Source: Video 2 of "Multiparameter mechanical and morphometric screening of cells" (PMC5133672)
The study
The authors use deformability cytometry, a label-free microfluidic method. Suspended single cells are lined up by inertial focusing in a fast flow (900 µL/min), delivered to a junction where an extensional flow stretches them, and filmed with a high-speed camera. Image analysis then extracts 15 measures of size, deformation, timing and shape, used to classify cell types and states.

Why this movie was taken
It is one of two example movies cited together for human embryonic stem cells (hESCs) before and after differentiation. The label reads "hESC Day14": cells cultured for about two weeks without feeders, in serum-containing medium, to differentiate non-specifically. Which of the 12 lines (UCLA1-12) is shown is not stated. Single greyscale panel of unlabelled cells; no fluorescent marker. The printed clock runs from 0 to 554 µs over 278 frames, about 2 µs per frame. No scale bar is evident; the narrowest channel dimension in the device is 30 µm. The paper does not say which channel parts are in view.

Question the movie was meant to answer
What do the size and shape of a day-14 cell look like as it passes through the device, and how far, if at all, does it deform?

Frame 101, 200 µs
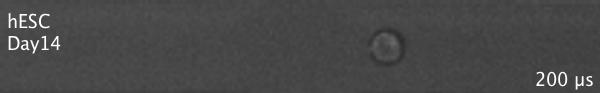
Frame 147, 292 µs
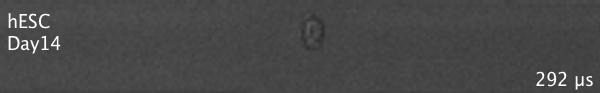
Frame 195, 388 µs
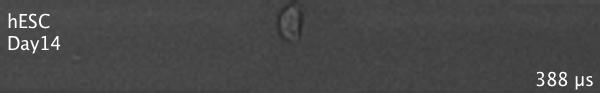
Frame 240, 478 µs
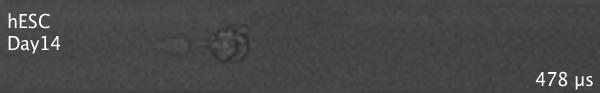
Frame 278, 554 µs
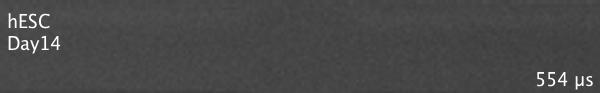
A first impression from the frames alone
A faint companion passes the cell body, crosses the junction and is drawn into a thread that stays on the opposing inlet's side. Seen: a low-contrast teardrop follows the lumpy body. It appears beyond the body at 500-506 µs as a narrow strip across the channel, and at about 522 µs it is a fainter thread still farther into the side fed by the opposite inlet. Inference: it resists stretching far less than any cell here, as a lysed ghost without a working cortex or released chromatin would. A body held in a simple planar stagnation flow should not keep moving against the opposing inflow. It may therefore sit at a different depth, where the two streams slide past each other, and its low contrast could be partly defocus. The notes record the thread but not this continued displacement.

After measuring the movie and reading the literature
Faint wisp crosses the junction in swirling flow
One faint blob trailing a lumpy cell really does cross the centre of the junction and leave as a thin streak on the far side, but 8 of 13 small specks that could be followed also crossed, which fits the swirling flow already known in such devices rather than anything special about the blob.

What could not be tested comes first: these are unlabelled two-dimensional movies, so neither the depth of the object, nor its contents, nor the local strain is known. The cause below is inferred from comparison with specks and published flows.

One pale, tailed blob follows a large lumpy body into the junction. It moves at about 15 pixels per frame until frame 247, is lost against the body for three frames, then reappears as an upright strip at x=314. Cells swing about x=300. From frame 251 to 266 the strip drifts from 314 to 346 while slowing from 3.6 to 0.3 pixels per frame, and narrows from 6-7 to 3-4 pixels before leaving at the top edge. Control frames show nothing there. The last few frames are near the detection limit, and real lengthening cannot be measured.

Does this say something about the blob, or about the flow? Of 13 small specks whose exit could be followed, 8 crossed to the side opposite their inlet: 3 of 3 in this movie and 5 of 10 in the day-0 movie, 6 from the left and 2 from the right. One follows nearly the blob's path, levelling 41 pixels past centre against the blob's 46. Against this, 5 of 13 turned back and left on their own side, and the other 7 crossing specks went only 15-27 pixels. So crossing is common but not universal, and the blob lies at the far end of the range.

Crossings in both directions, and a body moving left as the blob moves right (one event), fit a swirl about the outlet axis better than a shifted stagnation plane. Repeated swings in 10 of 12 passages fit too, though damped overshoot could contribute. Such a swirl is expected: the paper gives a Reynolds number near 100, cross-slots break symmetry near 40, and simulations at 120 with Di Carlo as co-author show oscillating central particles and a point particle that avoids the vortex and lingers in a slow zone. The source's main text and all five figures draw or describe a simple symmetric stretch; its supplementary document was not available.

The reader's idea that the object sits at a different depth, where the streams slide past each other, is therefore supported but inferred (about 75%). That it is a lysed ghost or chromatin is untested. Its path is no evidence of softness, and an apparently intact day-0 cell also ends as a long thread. Depth-resolved tracer beads would test the swirl; membrane and DNA dyes would identify the blob. A real observation, with a probable and already known cause.

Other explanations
1. Inertial overshoot in a flat stagnation flow (about 12%). For: cells overshoot by about 10 px, and most crossing specks go only 15-27 px. Against: the ghost keeps drifting one way for about 30 us to a plateau 46 px out without returning, and micron-scale specks should have little inertia. Fluid strain was not measured.
2. A passing body or inlet imbalance shifts the whole stagnation plane (about 10%). For: main 3 of 3 crossings are all left to right, so a rightward bias cannot be excluded in that movie alone; a large body is passing. Against: the body moves left while the ghost moves right (one event); Video 1 has crossings in both directions (3 from the left, 2 from the right).
3. The strip is material shed by the lumpy body, not the teardrop (about 10%; compatible with the swirl): hidden in frames 248-250, but speed and contrast carry through.
4. Static streak or artefact (<1%): it moves and is absent at control frames.
5. The path shows extreme softness: not supported, since specks that do not visibly stretch also cross. Softness rests only on the narrowing, and strain on its own streamline is unknown. 'Far less than any cell' may hold in this movie, but an apparently intact Video 1 cell ends as a thread spanning the field (frames 180-205).
6. Intact cell far out of focus (about 10%): the tail and the narrowing to 3-4 px argue against it; no staining exists to exclude it.

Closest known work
PMC10372015 (opened; Di Carlo co-author, Cytovale affiliation): nearest. Simulates a rigid sphere in a cross-slot with a steady vortex at Re 120, height-to-width 0.6. Same: central particles oscillate; a point particle entering on one side of mid-height avoids the vortex and lingers in a low-velocity zone. Differs: simulation, rigid sphere; matching the ghost's plateau to that zone is my inference, and the aspect ratio of the chip filmed here is not stated in the text I read.
PMC12087746 (opened): experimental spheroid tracks in a cross-slot; symmetry breaking near Re 40, spirals at Re 52-104. Differs: millimetre scale, tracks in the outlets.
PMC6445007 (opened): sister cytometry study, 60 x 30 um channels, about 500,000 frames/s; no match for vortex, oscillation, debris or dead.
PMC5018825 (abstract only): elastic asymmetry, a different mechanism.
Left as new: only a single example of a faint, narrowing object on such a path in a cell movie.

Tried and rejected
Automatic linking mixed cell texture with background ripple in Video 1, so specks were hand-seeded and checked in pictures; selection was by eye and not blinded. Main-movie seeds first locked onto the clock text and were redone with text excluded. Specks not counted because a cell overlaps them or they fade: Video 1 frames 42-47 (fades at x 267), 97-104 left and right, 152-169, 189-192 (probable duplicate), 219-221 (entry side unseen). A faint strip left of centre in Video 1 (x 295 to 281, frames 49-58) looked like a mirror-image ghost, but its approach could not be seen, so it is not counted. The faster swing in the day-0 movie was not pursued. Ghost stretch against fluid strain, tracer depth and staining could not be tested from these files.

